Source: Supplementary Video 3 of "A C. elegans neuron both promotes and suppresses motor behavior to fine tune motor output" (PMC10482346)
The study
The authors use optogenetics, laser ablation, calcium imaging and genetics to ask how the interneuron RIM and its partner neurons control reversals. One of their assays counts spontaneous reversals in freely crawling worms; a reversal is scored when the worm stops moving forward and backs up for at least half of one head swing.

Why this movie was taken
It is the wild-type (N2) reference for similar 10-min recordings of worms with altered glutamate signalling. By the methods, a day 1 adult is placed on a plate without food and followed by an automated single-worm tracking system. One panel, greyscale, no fluorescent marker and no light stimulus described. The label reads "N2, 8x speed"; the printed clock (min:s) runs from 00:00.00 to 09:55.26. Many file frames are repeats. No scale bar; head and tail are not labelled.

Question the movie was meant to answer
How does an unstimulated wild-type worm move over about 10 min without food, and does it reverse, when and how often?

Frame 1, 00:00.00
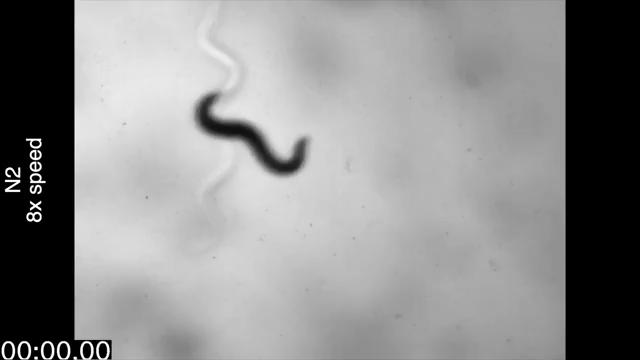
A day 1 adult hermaphrodite (the usual sex in such assays) crawls on its side, so its undulation shows as bends in the plane of the agar. Motor neurons along the ventral cord contract dorsal and ventral body-wall muscle in alternation. Waves passing from head to tail push the worm forward, and waves passing from tail to head back it up. From other work, AVB and PVC promote forward drive through B-type motor neurons, while AVA, AVD and AVE promote reversal through A-type ones. RIM is coupled to this reversal circuit and uses glutamate, tyramine and gap junctions. Without food, worms usually first search locally with frequent reversals and turns, then make longer runs over many minutes. This recording tests how often an intact circuit switches direction without an imposed stimulus.

The worm now holds an S-shaped posture with opposite bends along the body, as expected of an animal carrying a crawling wave. A wavy groove pressed into the agar meets one end, and a fainter one emerges near midbody, so this ground has already been crossed. The groove would lie behind the tail in a forward run, but also ahead of the head after backing up. One still frame cannot give direction or confirm which end is the head.

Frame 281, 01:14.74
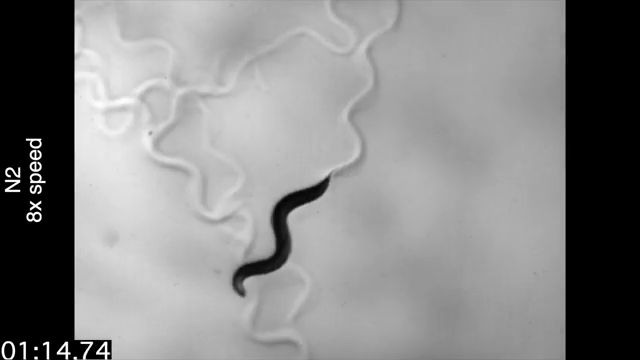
The worm is searching locally: it alternates forward runs with two clear reversals and circles back toward ground it has already crossed. Its ends can be told apart, because the tail tapers to a point and trails a groove while the paler, blunter head leads. It first runs forward at nearly a quarter of a body length per second. At 00:19 it backs up about half a body length for 2 s, its tail hooking off the old track, and then bends its head deeply and leaves at a steep angle.

After crossing clean agar it reverses again from 00:48 to about 00:58, retreating roughly two body lengths tail first. Midway, around 00:53, the head curls on itself but reopens as the retreat continues. The head then swings right round, so by 01:02 the body is sharply hooked, and by 01:14 the worm runs forward toward the older grooves.

Both retreats exceed the half-head-swing criterion. AVA and A-type motor neurons probably drove them. In other work RIM lengthens reversals through glutamate and tyramine (PMC8570696), so it may have sustained the long one before AVB/B-type drive recovered.

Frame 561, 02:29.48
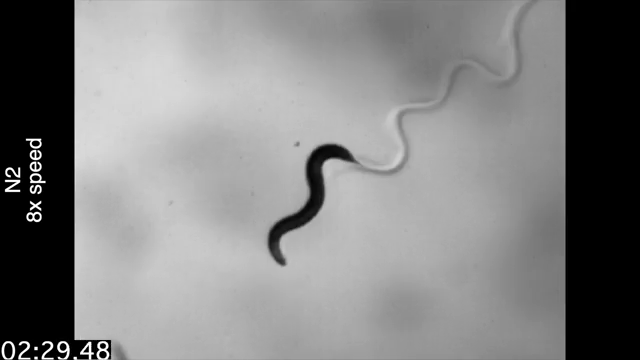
The worm leaves its tangled search area and makes longer forward runs, broken by one short reversal. By 01:39 the head leads onto uncrossed agar, and from about 01:46 forward progress slows, with the front of the body sharply hooked at 01:52. Over the next 3 s the head pulls back out of this hook and the tail slides up and bends off its track, a retreat of about a third of a body length. By 01:57 the head has bent deeply to the other side and forward movement resumes at a steep angle, leaving the vacated hook as a blind spur.

Underneath, the AVA-centred circuit, with RIM, probably interrupted forward drive briefly, and head and neck motor neurons then biased the bend that set the new course. From 02:04 to 02:29 the worm runs forward, covering more than a body length in the first 12 s and leaving an unbranched groove, consistent with sustained AVB/B-type drive. One long run does not yet establish a switch from local search to dispersal.

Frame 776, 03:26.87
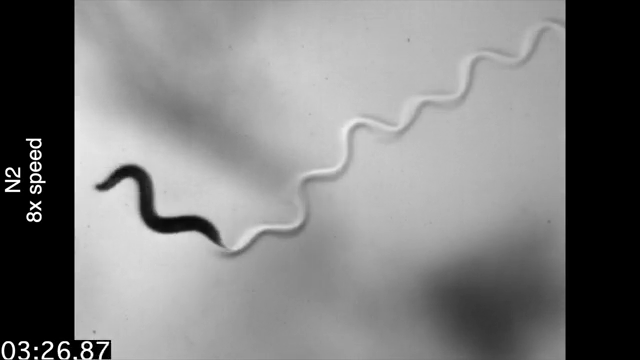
The worm makes one full reversal between two forward runs. After nearly pausing around 02:43 and advancing a little more, it starts backing at about 02:48: its head pulls out of a fresh groove that continues past the nose. Over the next 6 s it retreats about one body length at roughly a fifth of a body length per second, and the tail leaves a short hooked groove off its old path. Forward drive is back by 02:56, and by 02:58 the head has branched away from the vacated groove. This comfortably exceeds the study's half-head-swing criterion.

With no light stimulus described, AVA and the A-type motor neurons probably took over for several seconds, with RIM helping to sustain the backward state. In other work, RIM's tyramine also inhibits the forward-command neuron AVB (PMC8570696). The new run departs at a moderate angle, without a visible tight omega bend.

The worm then advances several body lengths along an unbranched groove. By 03:26 it has veered again with no blind branch at the corner, so it probably steered during forward crawling.

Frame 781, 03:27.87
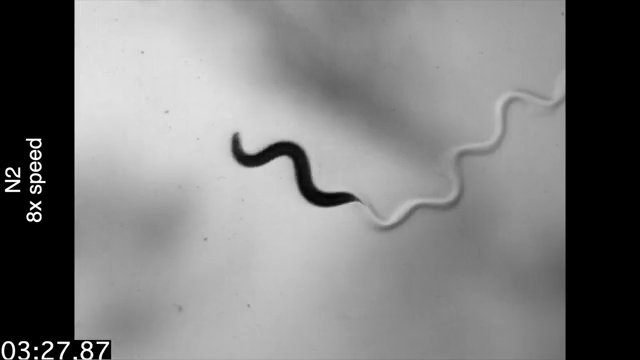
The worm keeps crawling forward, now sampled finely enough to show how a new bend is laid down. In 1 s the head moves on into uncrossed agar and its tip swings to the opposite side, adding a bend where the nose had been. The older bends stay almost fixed relative to the groove while the body slides through them, and the tail leaves a short new stretch of track. The worm advances only about a seventh of a body length; its larger jump in the field is the tracker recentering.

The head swing probably reflects head and neck motor neurons such as SMD and RMD switching contraction between dorsal and ventral muscle. In other work, B-type motor neurons sense the bend in front and pass it tailward, which fits body segments following the head's path. The worm does not back up in these samples, so AVB-supported forward drive probably persists, and this head swing is ordinary undulation rather than evidence of a turn.

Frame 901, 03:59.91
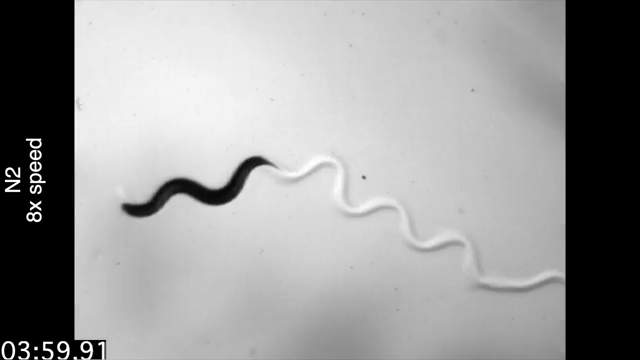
The worm sustains forward drive for most of this interval, then starts to back up in its last second. By 03:54 it has travelled more than four body lengths along its track over uncrossed agar, leaving a groove without blind branches. Around 03:38 the front half of the body flattens behind a hooked head tip. This bend was probably weaker or delayed, and it remains in the groove as a long, nearly straight stretch. Regular waves then resume, and the worm veers after 03:49 without a spur, so it probably steered through biased head and neck bending while AVB/B-type drive continued.

After 03:54 the advance slows steadily and almost stops by 03:58. Between 03:58 and 03:59 the head pulls back about a tenth of a body length, leaving a faint fresh mark beyond the nose, while the tail slides back into its own groove. The whole body therefore moves backward, and not only the head, as AVA and RIM activation would produce. The retreat is still too short here to score as a reversal.

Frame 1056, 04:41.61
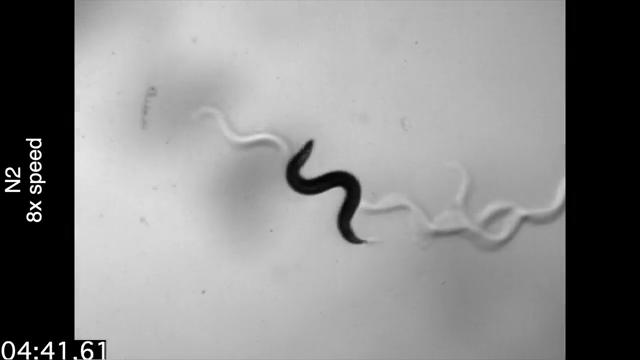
The worm finishes a brief pullback and then reverses twice more in about 40 s, so the intact circuit keeps switching direction without any imposed stimulus. The retreat that began just before 04:00 ends at about 04:01 after roughly a quarter of a body length, probably just enough for the half-head-swing criterion. The head then advances a little onto uncrossed agar. From 04:05 to 04:09 the worm backs up nearly 0.9 body length down that groove, while the tail hooks off its old track. By 04:13 a short groove lies beyond the tail and the head bends off its vacated path, so forward drive has resumed.

The head branches away without a tight omega bend and the worm runs forward until about 04:35. It then backs up about 0.8 body length in 4 s, leaving an empty groove ahead and its tail off track. Backing has stopped by 04:40, and at 04:41 the sharply bent head is starting a new course.

AVA and A-type motor neurons probably drove each retreat, with RIM helping to sustain it; their quick ending suggests that AVB/B-type drive recovers within seconds.

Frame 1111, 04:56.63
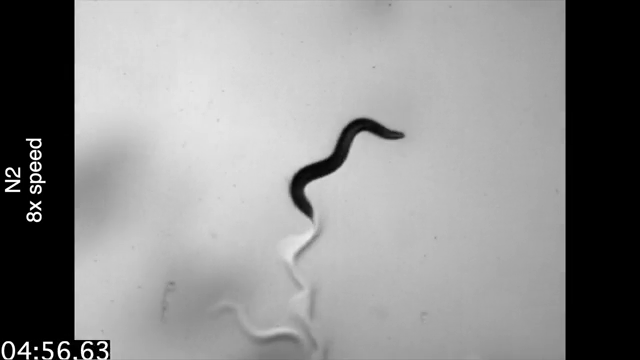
The second reversal has ended, and the worm takes up a new forward run that lasts the rest of the interval. By 04:43 its sharply bent head leads onto uncrossed agar beside the vacated groove. The tail then slides back up the path it made while retreating and leaves it as a blind hook. This directly shows how a reversal leaves an empty branch ahead and a spur behind.

The worm reorients in stages, without a tight omega bend. Its first deep head bend sets it at a steep angle to the old run, and after 04:53 the head curves farther the same way with no blind branch at the corner. In about 15 s it advances nearly two body lengths along its track, fastest at the end. AVA and RIM activity has probably fallen, letting AVB/B-type drive recover, while head and neck motor neurons such as SMD probably bias the bends that steer it.

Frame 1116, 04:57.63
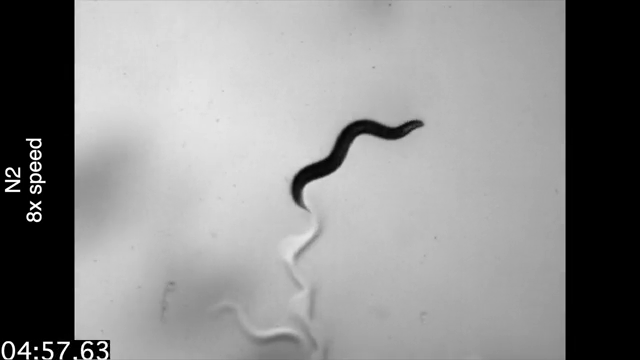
The worm continues its forward run, and the head now bends back against the recent veer. In 1 s the nose advances onto uncrossed agar by roughly a tenth of a body length, while its tip swings to the opposite side and adds a new shallow bend. The older bends stay nearly fixed on the agar as the body slides through them, and the tail withdraws along its own track, leaving a short new stretch of groove. This pace is close to the average over the preceding run.

Head and neck motor neurons such as SMD and RMD have probably switched contraction to the opposite dorsal or ventral muscle, with AVB/B-type drive still carrying the wave tailward. The counter-bend suggests that the turning bias has eased, although one swing cannot show that the new course is settled. The nose leaves no vacated groove, so there is no sign of a reversal about 15 s after the last one ended.

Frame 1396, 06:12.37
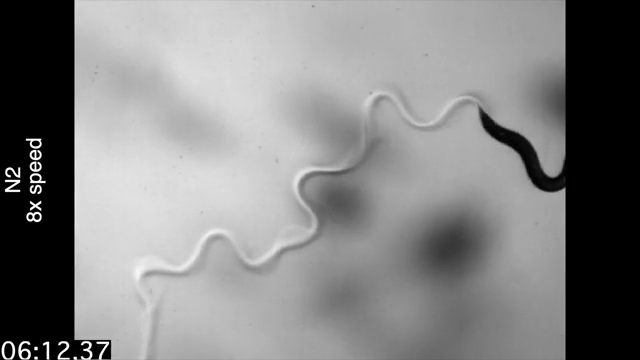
The worm goes through three reversals and two omega-like turns in 40 s, then settles into a long forward run. From 04:57 to 04:59 it backs up about a third of a body length, leaving an empty side groove, and bends its head away onto a new course. At 05:11 the head curls deeply, and from 05:13 to 05:17 the worm retreats about 0.9 body length. The head then bends tightly, crosses the body and slides out past the tail by 05:24, an omega-like turn.

Forward drive lasts only about 4 s. From 05:28 to 05:36 the worm backs up roughly two body lengths with deep waves, and a second omega-like turn at 05:37-05:40 carries the head past the body. AVA and A-type motor neurons probably drove these retreats. In other work longer reversals more often end in omega turns, and RIM's tyramine both lengthens reversals and sharpens the turn through SER-2 (PMC8570696, PMC3614513).

From 05:40 the worm moves forward in every measured sample, at about a fifth of a body length per second, so AVB/B-type drive probably dominates again while AVA and RIM stay quiet.

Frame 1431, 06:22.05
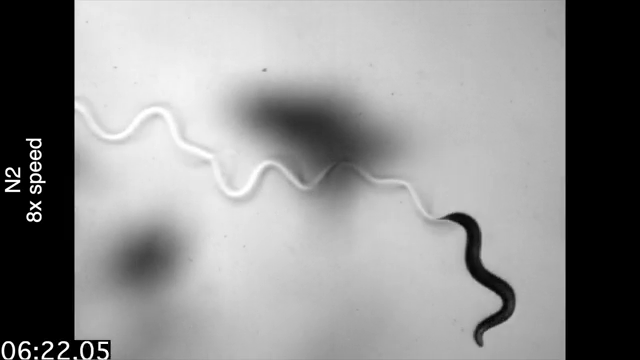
The worm extends its forward run without reversing and turns onto a steeper course. From 06:12 to 06:22 the tail slides about two body lengths along the path the head laid down, moving forward in every sample where it is visible. The head is out of view at first and the whole worm briefly at 06:16, but the emerging groove has no blind branch or hooked spur, so a scorable retreat is unlikely. A faint smudge beside one corner could be from a head swing.

The pace is uneven: the worm moves quickly until about 06:19, then at roughly half that rate while the nose still advances. As it slows, the head tip swings to the opposite side and the front of the body leads away steeply. AVB/B-type drive has probably persisted with AVA and RIM quiet, while SMD and other head and neck motor neurons bias the bends. The slowing alone does not predict a reversal; at 03:59 similar slowing was followed by renewed advance first.

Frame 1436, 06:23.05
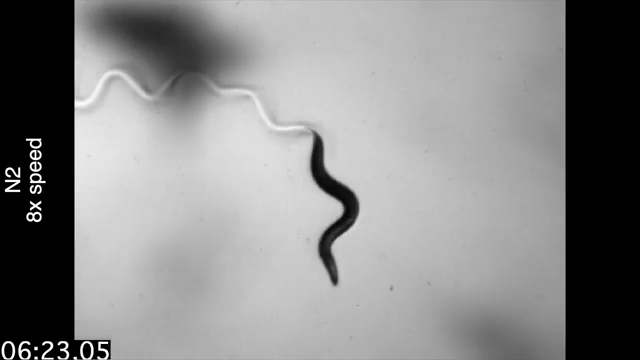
The worm keeps crawling forward, and its whole body is now on the steeper course. In 1 s the tail slides along its own track to the corner where the path turned, leaving a clean stretch of groove with no spur. The nose moves about a sixth of a body length onto uncrossed agar. This is no slower than the last few seconds and perhaps slightly faster, so the slowing after 06:19 has not led to a reversal.

The hook that the head tip made at 06:22 now sits behind the nose as a neck bend at almost the same place on the agar, while the larger midbody bend also stays put as the body slides through it. The head swing has therefore become part of the travelling wave. SMD and RMD probably set that bend, and B-type motor neurons, supported by AVB, pass it tailward. The nose leaves no empty groove ahead, so there is no sign that AVA and RIM have taken over.

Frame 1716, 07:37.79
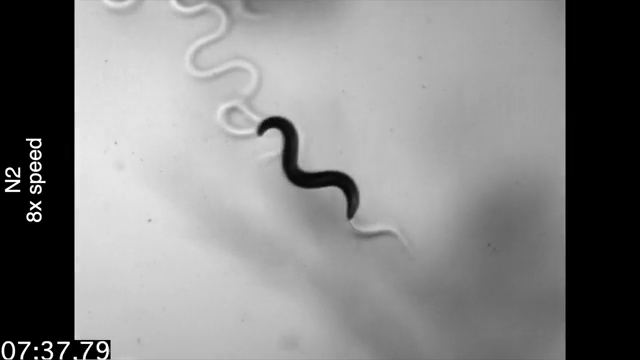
The worm keeps up a forward run until about 07:03, broken by one small pullback, then makes a series of long reversals and omega-like turns, so forward drive has not settled into lasting dispersal. From 06:43 to 06:45 the whole body slides back about a quarter of a body length, leaving a blind mark, and the head then veers onto a new course.

From 07:03 to 07:10 the worm backs up more than one and a half body lengths, and the head bends tightly across the body in an omega-like turn. The head emerges only briefly: by 07:16 it is pulling back out of a new spur, and the worm retreats tail first for nearly two body lengths until 07:23. A second omega-like turn at 07:24-07:27 again ends with the head leading past the tail. AVA and A-type motor neurons probably drove these retreats with RIM prolonging them, before head and ventral muscle closed the turns.

The worm then advances about one body length. At about 07:36 it starts backing again: by 07:37 the head has left an empty groove and the tail leads toward the last loop.

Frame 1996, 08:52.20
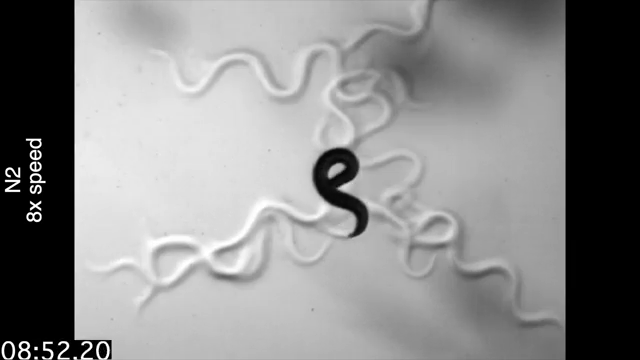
The worm stays in a tight local search: it finishes one reversal and makes four more. The retreat under way at 07:37 ends at about 07:41 after at least one body length, and an omega-like turn brings the head out the far side by 07:46. After a short run the worm backs up about 0.6 body length from 07:51 to 07:55, leaving a blind branch ahead and a hooked spur behind, and sets off at a new angle by 08:02.

From 08:08 to 08:13 it retreats just over a body length down its fresh track, then advances off that track without coiling. A shorter retreat from 08:25 to 08:28 leads into an omega-like turn at 08:29-08:32, which sends the worm back roughly the way it came. It backs up again from 08:47 to 08:50, about 0.7 body length, and at 08:52 the head is curled across the body in another omega-like turn.

AVA-centred drive, supported by RIM, probably keeps interrupting recovering AVB/B-type drive, while SMD and other head motor neurons help close the deep turns. Retreats of similar length end both with and without a coil, so length alone does not set the turn.

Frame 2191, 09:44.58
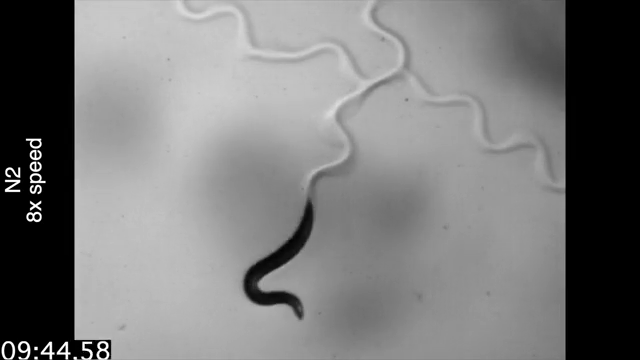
The worm reverses once more, then leaves its tangled search area on a forward run that lasts from about 09:04 to the end of this interval. By 08:55 the head has slid out past the tail, finishing the omega-like turn, but it barely advances. From 08:57 to about 09:00 the body backs up roughly half a body length and pushes the tail onto a new side path. The head curls until it touches the body at 09:01, reopens, and by 09:05 leads away; the tail follows up its side path by 09:09.

The worm curves steeply around by 09:17 with no blind branch, so it steers while crawling. It advances about one body length along its track every 6 s, crossing older grooves at 09:26 and 09:35. The side branches there are those crossed tracks, not new reversals.

AVB/B-type drive has probably held for about 40 s, with AVA and RIM mostly quiet. Forward drive can therefore recover soon after a dense series of reversals, but earlier runs this long ended in reversals, so this is not yet dispersal.

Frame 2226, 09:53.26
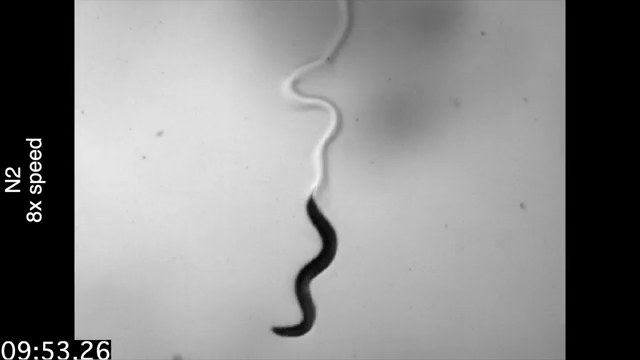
The worm keeps up its forward run onto clean agar, so forward drive has now lasted nearly 50 s since the late reversals. In about 9 s it covers roughly one and a half body lengths along its track at a fairly even pace, similar to before. Its tail follows the groove made by the head, with no blind branch or spur.

The deep bend near midbody at 09:44 stays almost fixed on the agar as the body passes through it, and remains behind as a sharp kink in the track. The next bends are shallower, so the body looks straighter around 09:49 before fuller waves return. SMD, RMD and other head motor neurons probably set these differing amplitudes, and B-type neurons, supported by AVB, pass them tailward.

By 09:53 the head tip points steeply sideways, but with no vacated groove ahead this is a head swing, perhaps the start of a veer. AVA and RIM have probably stayed quiet; the recording is nearly over, so whether this run becomes dispersal remains open.

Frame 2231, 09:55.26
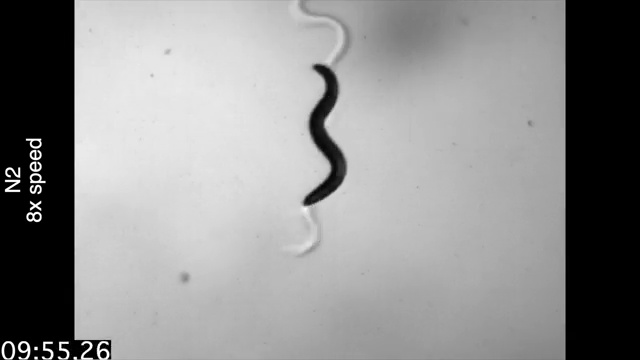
The worm reverses, so the forward run of about 50 s ends in backing rather than dispersal. In the first second the head pulls out of the sharp hook it had just made, leaving an empty groove ahead. By 09:55 it has retreated about 0.4 body length, more than half a head swing, and slightly faster than it had been advancing. The steep head swing at 09:53 was therefore the last bend before a reversal, not the start of a forward veer.

The body slides backward through bends that stay nearly fixed on the agar, first retracing its track; then the tail hooks off it, as expected of waves now starting at the tail. AVA and A-type motor neurons have probably overtaken AVB/B-type drive within about a second, with RIM helping to sustain the backward state. The movie ends mid-reversal, leaving its full length and any following turn unknown. Without an imposed stimulus, the worm has kept switching direction throughout the recording, at irregular intervals from a few seconds to over a minute.

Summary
The worm crawls by passing alternating dorsal and ventral bends along its body. Waves from the head drive it forward and waves from the tail back it up. From other work, AVB/B-type motor neurons support forward drive, while AVA/A-type neurons with RIM support reversal; no neuron is imaged here. The worm first searched locally, backing up half a body length at 00:19 and about two body lengths from 00:48 to 00:58. After a short reversal at 01:53 and one of a body length at 02:48, it ran forward for about a minute. Six reversals then began between 03:59 and 05:28; the last two, the second about two body lengths long, ended in omega-like coils. A run from 05:40 to 07:03 was broken only by a small pullback at 06:43. Eight reversals followed between 07:03 and 09:00, several ending in coils. Forward drive then held for about 50 s before the worm backed up again at 09:53, and the movie ended mid-reversal.

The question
Yes, the unstimulated worm reverses repeatedly. I count 20 reversals in just under 10 min, about two per minute, beginning near 00:19, 00:48, 01:53, 02:48, 03:59, 04:05, 04:35, 04:58, 05:13, 05:28, 06:43, 07:03, 07:15, 07:36, 07:51, 08:08, 08:25, 08:47, 08:57 and 09:53. Each backward stroke is followed in samples about 1 s apart. Those at 03:59 and 06:43 cover only about a quarter of a body length, so they are nearest the half-head-swing limit, and shorter ones could be missed. Retreats range up to about two body lengths. Outside the coils, the worm moves forward about 80% of the time and backward about 16%. The best evidence is the body sliding back out of its own groove at 02:48, 05:28 and 09:53. One worm cannot set the wild-type rate.

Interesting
Reversals look bunched after 03:59 and after 07:03, but their spacing is no more clustered than randomly timed events would be. This fits switching with little memory, and in other work forward runs also have exponentially distributed durations (PMC8570696). A slow change in how easily AVA and RIM take over is not excluded. Confidence is low with 20 events. Test interval statistics across many worms, alongside calcium imaging of AVA, RIM and AVB.

Reversals that ended with the head crossing the body in an omega-like coil tended to be longer (median about 1.1 body lengths, against 0.6 for the others), but the difference is not secure. Retreats of about a body length at 02:48 and 08:08 led to no coil. In other work long reversals more often end in omega turns, and tyramine-deficient *tdc-1* worms make fewer and shallower ones (PMC8570696). To separate cause from association, end reversals early by silencing AVA and measure the turn.

The worm backs up faster than it advances, at about 0.20 against 0.15 body length per second. Tyramine from RIM may contribute, since its loss slows reversals in other work (PMC8570696), or A-type motor drive may simply run faster. Confidence is moderate for the difference in this worm, low for the cause. Compare both speeds within single worms in wild type, *tdc-1* and RIM-silenced animals.

